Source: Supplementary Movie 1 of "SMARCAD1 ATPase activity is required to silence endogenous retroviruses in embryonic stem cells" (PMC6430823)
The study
The authors deplete SMARCAD1 from cultured mouse embryonic stem cells with short hairpin RNAs and examine the cells, their chromatin and the activity of endogenous retroviruses.

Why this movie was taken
It is part of the basic description of how the cells grow. These are the control cells, E14 mouse embryonic stem cells with a control hairpin that still express SMARCAD1; a companion movie shows the knockdown. E14 cells are grown without feeder cells. They were seeded in 96-well plates and imaged from seeding in an IncuCyte ZOOM live imager, about every 3 h for about 3 days. Single grey-scale panel; no fluorescent marker is shown. The clock at bottom right runs from 0d 0h 0m to 3d 3h 32m. Scale bar 400 µm; printed field 1.75 x 1.29 mm. The seeding density of this well is not stated.

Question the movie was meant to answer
How do control cells grow over about three days after seeding, what shapes do they and any groups they form take, and is there visible cell death?

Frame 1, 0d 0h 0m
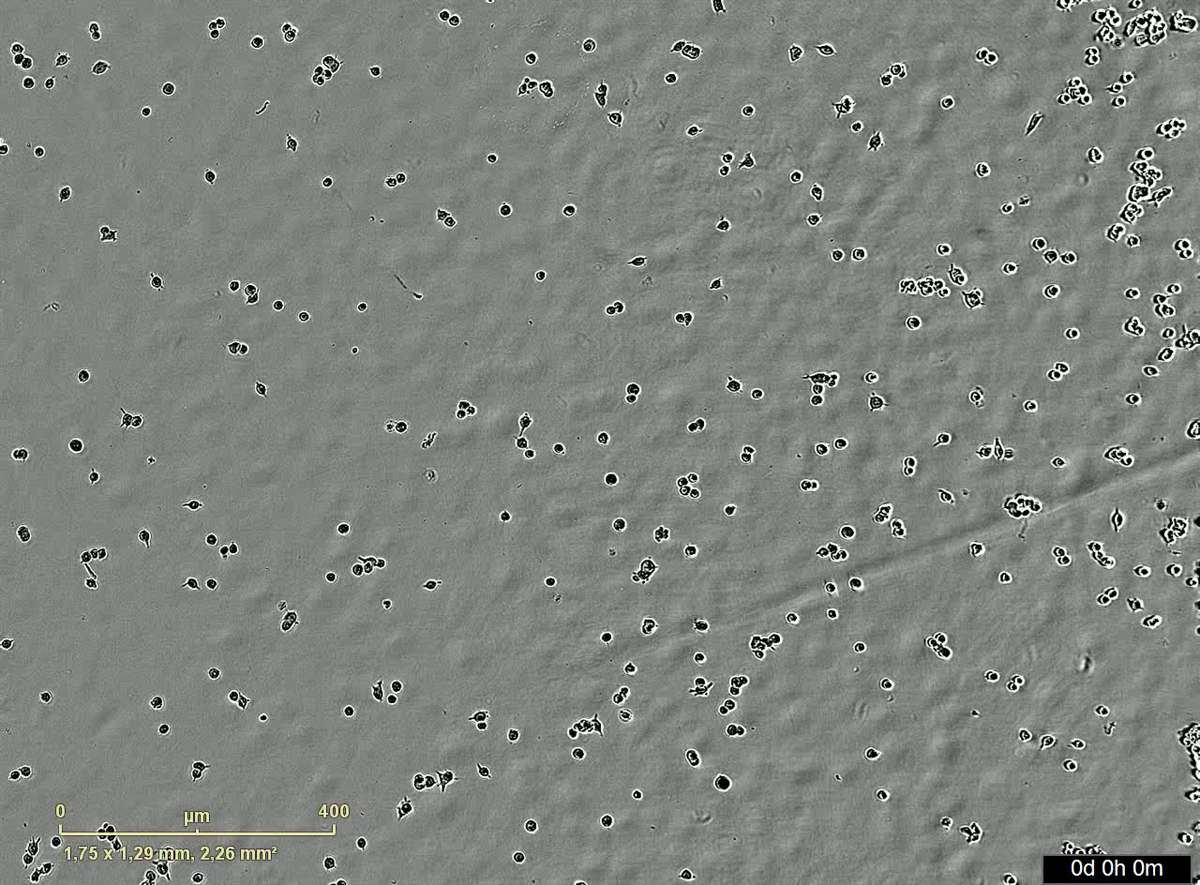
Mouse embryonic stem cells have just been dissociated and seeded, and most have not yet spread. Most are round and roughly 15 µm across, lying singly, in pairs or in small clumps. A minority are already angular or spindle-shaped, with short spiky protrusions, so integrin-based adhesion and actin-driven spreading have probably begun in them. The pairs and clumps could be incompletely dissociated cells, cells that met while settling, or a few recent divisions; one frame cannot separate these. Cells are denser toward one side, probably from uneven settling, which should affect how soon neighbouring groups meet.

In serum-based medium with LIF, such cells are reported to divide about every 11 to 14 h (PMC6541595), and on gelatin E-cadherin holds them in tight colonies (PMC1762325), so colonies can arise by both division and merging. These control cells keep SMARCAD1, an ATPase that remodels nucleosomes; other work shows that it binds KAP1 (TRIM28) directly (PMC6688830), a corepressor that helps silence endogenous retroviruses through H3K9 methylation. Phase-type contrast reports shape and number, not chromatin state, so this movie sets the growth baseline for the knockdown.

No established colonies are present yet. Rounding here fits recent detachment and is not evidence of death; the few small fragments could be debris carried over from seeding.

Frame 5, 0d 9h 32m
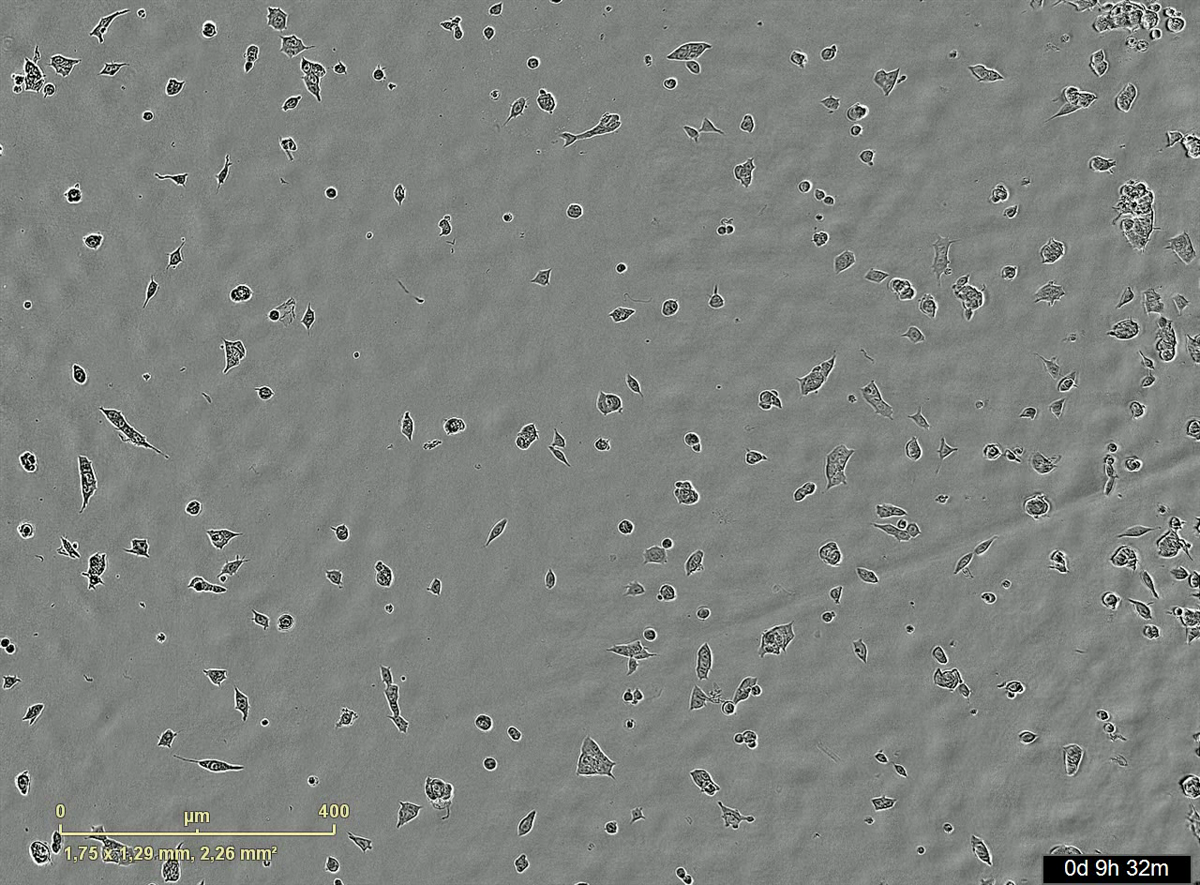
The cells have attached, spread and begun to build small colonies. Little changed in the first 10 minutes, but by about 3.5 h many round cells had become spindle-shaped or angular with pointed protrusions, and by 9.5 h many more were angular, spindle-shaped or part of flat islands. Integrins gripping the coated plastic and actin pushing out the edge would explain this. The cells also look fainter at 9.5 h, but fixed debris dims with them, so much of that is focus and does not show that the cells thinned.

Neighbouring cells have also drawn together: bead-like pairs and clumps are now compact islands with blurred internal borders, some domed and others flat and angular, probably joined by E-cadherin. The islands are mostly a few cells across and largest on the densely seeded side, so early colony size partly reflects seeding and merging. Some divisions are likely, but this is under one typical cycle and 3 h sampling would miss most mitoses.

A minority stay round, whether attaching late, dividing or failing. Scattered small fragments could include some dead cells, but there is no widespread loss.

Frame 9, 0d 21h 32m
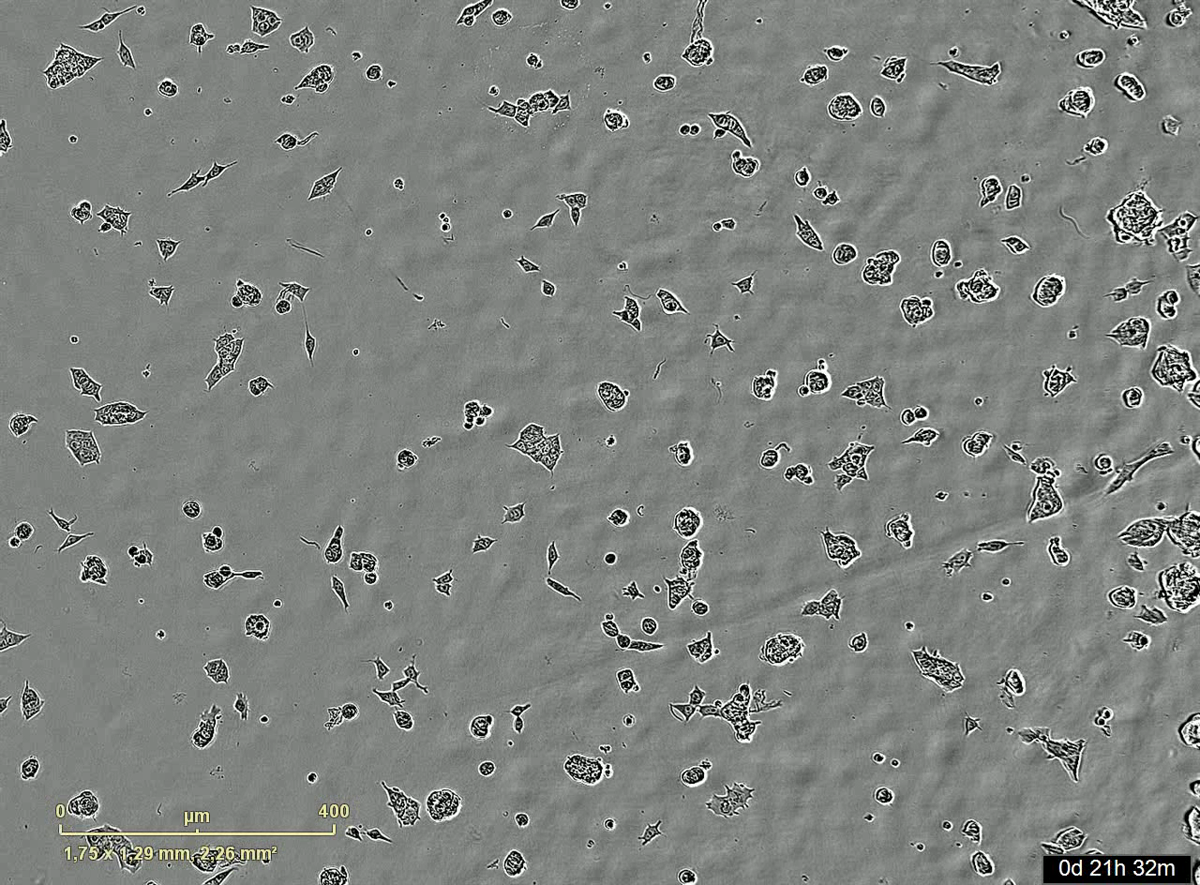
The cells are now building colonies, and growth within islands is probably adding to the merging seen earlier. Over these 12 hours many islands enlarged to about 40–60 µm across, and the largest lying wholly within the field, on the dense side, reach about 80 µm. The area covered by cells rose by roughly 60%, and by a similar proportion on the sparse side, where neighbours are far apart. Merging alone does not add area, so this favours division, although further spreading could contribute; about one cell cycle has passed, but individual mitoses cannot be resolved at 3 h sampling.

The bead-like aggregate near the dense edge drew into a compact mass, probably as E-cadherin contacts and cortical actomyosin pulled its cells together. Shape is not yet settled: domed, smooth-edged islands coexist with flat angular ones, and some switch between these forms within 3 h, suggesting that cell–cell cohesion and spreading on the substrate still compete. Many single spindle-shaped cells remain and change position between frames.

Small round bodies sit beside several islands; they could be mitotic, loosely attached or dying cells. Some death is plausible, but expansion clearly outweighs loss.

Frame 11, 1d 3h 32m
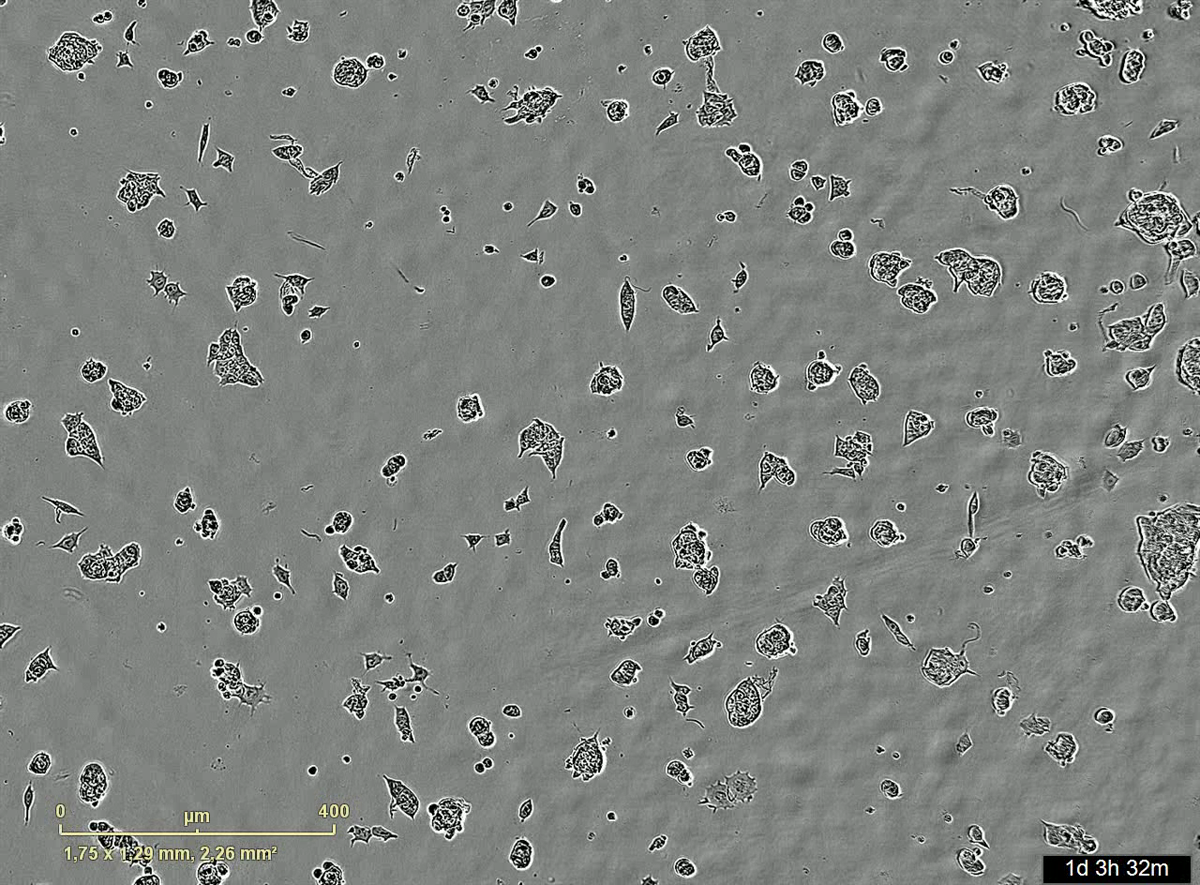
The colonies are now growing increasingly by fusing and compacting, with division probably adding to them. On the dense side, two neighbouring colonies enlarged while still separate, then joined within about 3 h into one mass roughly 150 µm tall; a jump that fast is merging, not proliferation. A branched, angular group in the sparser area pulled into a smooth oval over the 6 h, and an elongated colony on the dense side rounded up. New E-cadherin contacts, with cortical actomyosin tension minimising exposed surface, probably drive this.

Cohesion is gaining over spreading in many groups, though not uniformly: the fused colony keeps angular corners, and some islands remain flat or spiky. Single spindle-shaped cells persist and keep moving, so a motile population remains available to join islands.

Small round bodies still sit beside several colonies. Some may be dying cells, but without a death marker they could also be mitotic or loosely attached, and no colony has visibly collapsed.

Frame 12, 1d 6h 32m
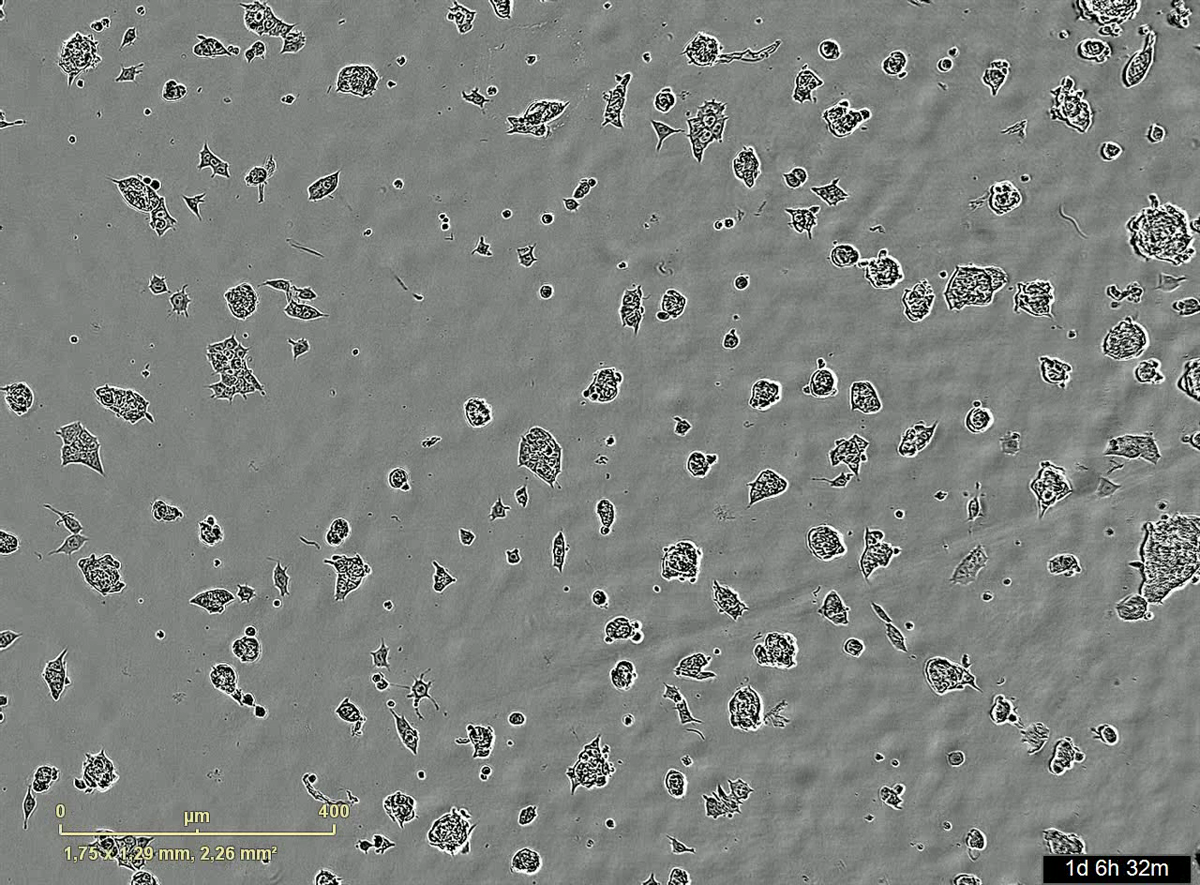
Colonies are still consolidating, and over these 3 h that means mostly remodelling groups that already touch rather than many new fusions. On the dense side, a two-lobed colony closed its cleft to become one block about 95 µm across, and a flat, angular group there was probably the one that drew up into a smooth oval of about 65 µm. In the sparser area, another ragged island became a smooth oval. E-cadherin contacts spreading between cells, with cortical tension shortening the outer edge, would explain this. The largest colony also lost its visible internal boundary, as expected if its two parts have integrated.

Compaction remains reversible: at least two rounded colonies put out angular, pointed edges, so cohesion is not yet dominant. A thin strand that had seemed to bridge two groups now swings away from the same colony with a free end. It is probably a loose fibre of matrix or debris rather than a cell–cell link, so its release says nothing about cohesion. Some flat, low-contrast cells also persist, probably strongly spread on the plastic.

Division probably adds cells, but shape changes this large obscure it. Small round bodies remain beside colonies, without any widespread loss.

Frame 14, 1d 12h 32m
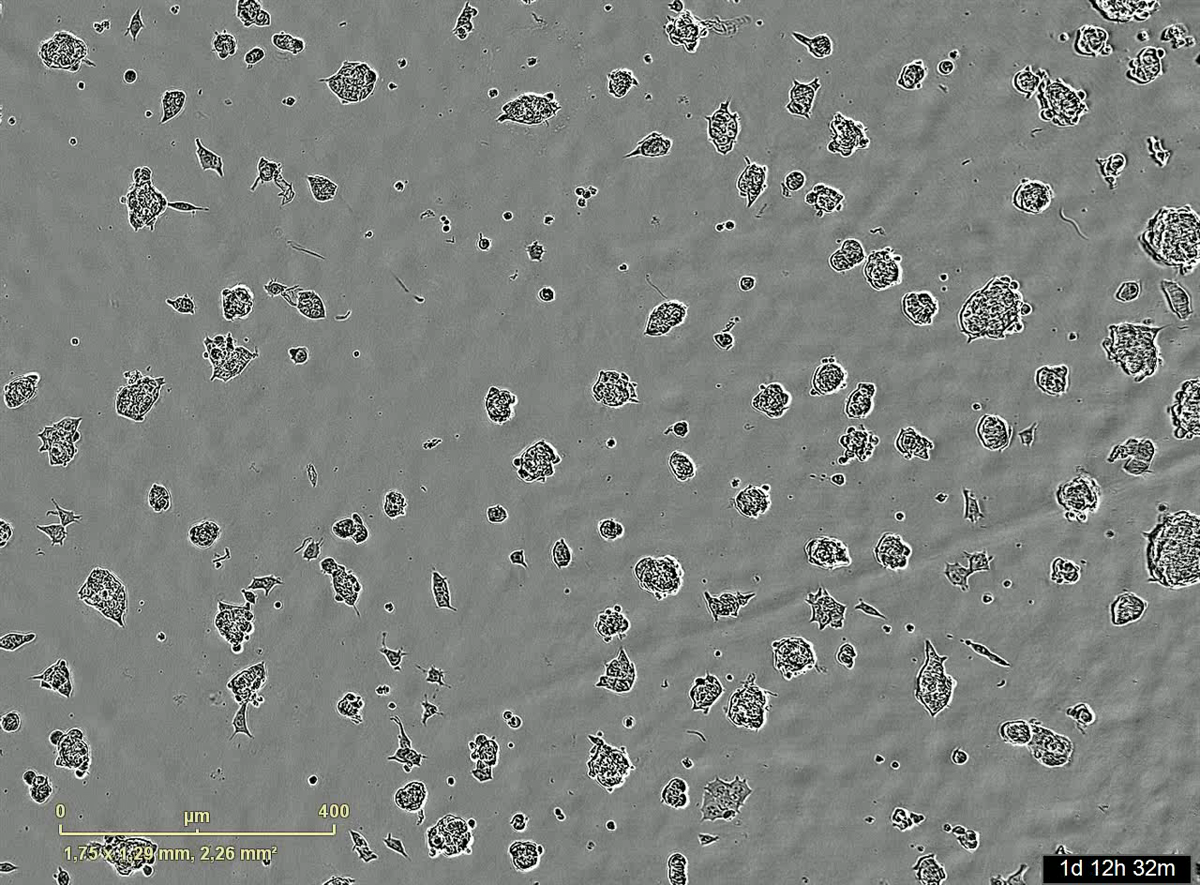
Colonies are fusing again, and what follows a fusion varies. On the dense side, two neighbours came into contact within 3 h and by 6 h were a single domed mass about 100 µm across with no visible boundary, so contact and integration took only a few hours, much as in the earlier fusion. Nearby, a smooth round colony touched a smaller neighbour and became one flatter, sharp-cornered colony; there, actin-driven spreading probably outpulled cortical tension.

The largest colony has now lost most of the angular corners it kept after its own fusion, suggesting that compaction continues well after joining. An angular colony beside it also rounded up.

One flat, strongly spread patch became two angular cells lying side by side, consistent with division, although two overlapping cells moving apart would look the same.

Small round bodies now stud the rims of several colonies. They could be mitotic, weakly held or dying cells; their host colonies remain intact, so any loss is limited.

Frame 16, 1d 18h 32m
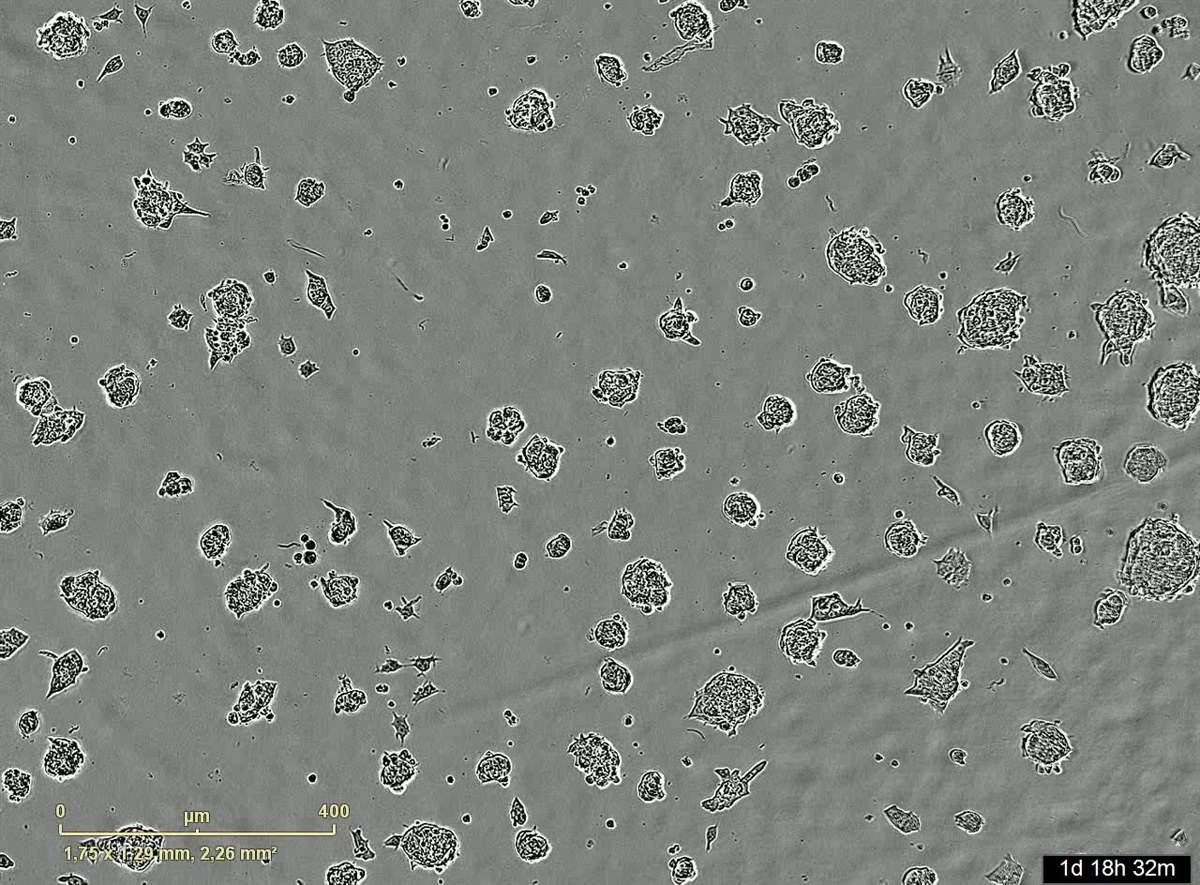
Colonies are now fusing over much of the field, with each fusion still at a different stage. On the dense side, two adjacent smooth colonies touched by 3 h and were one domed mass about 90 µm across by 6 h. Lower in that region, two others merged into a flatter, spiky colony about 110 µm across, where spreading again offsets cohesion. In the sparser area, at least two pairs have met but keep a visible boundary, so E-cadherin contacts may be only partly extended.

One elongated single cell became two end-to-end cells joined by a thin strand at 3 h, then two separate cells. This fits division with a lingering cytoplasmic bridge, though a neighbouring round body spreading could mimic it. The two angular cells suggested earlier as a division probably rejoined as one flat patch, so that case remains undecided.

Compaction is still local: a rounded dense-side colony has extended leg-like protrusions. In the sparser area, a small flat group that was spread at 3 h has been replaced at the same spot by a few separate, dark round bodies. They could be mitotic, temporarily detaching or dying cells, and rounding alone cannot tell which; colonies remain intact.

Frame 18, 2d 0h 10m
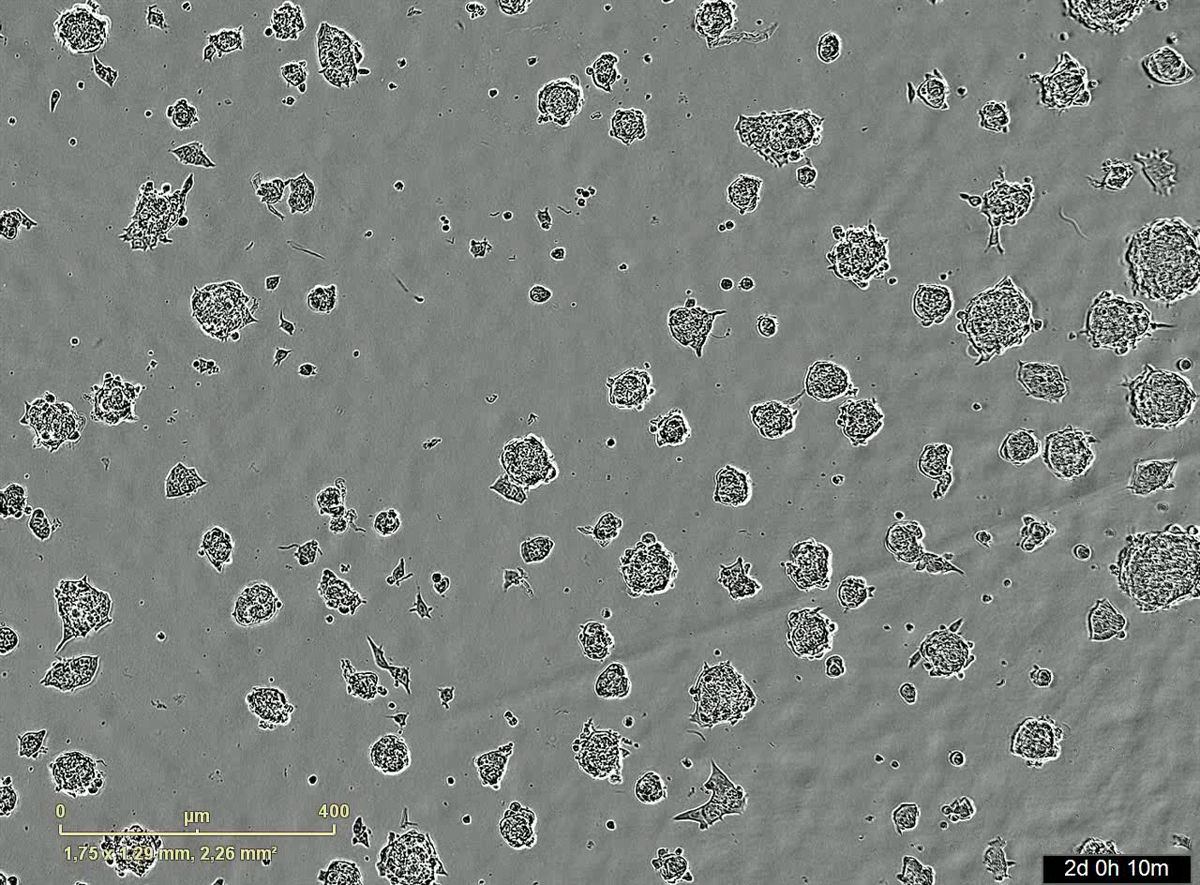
The adjoining colonies are now completing their fusions. In the sparser area, two pairs that still showed a boundary became single masses by 3 h and then drew in to rounded colonies, one about 95 µm across. A third pair went from beads side by side to one elongated group to a mostly compact colony. E-cadherin contacts probably extended first, with cortical tension rounding the whole afterwards. Another pair nearer the dense side also merged, but stayed flat and angular at about 130 µm wide.

Spreading still reverses compaction: a smooth colony in the sparse area rounded further by 3 h, then flattened into an angular one with a tail, while a flat, spiky dense-side colony rounded up.

One cluster of dark round bodies I had considered possibly dying was replaced at the same spot by a small angular, adherent group, so at least some were probably viable. Other isolated bodies neither moved nor spread, which fits dead cells or debris, but colonies show no general collapse.

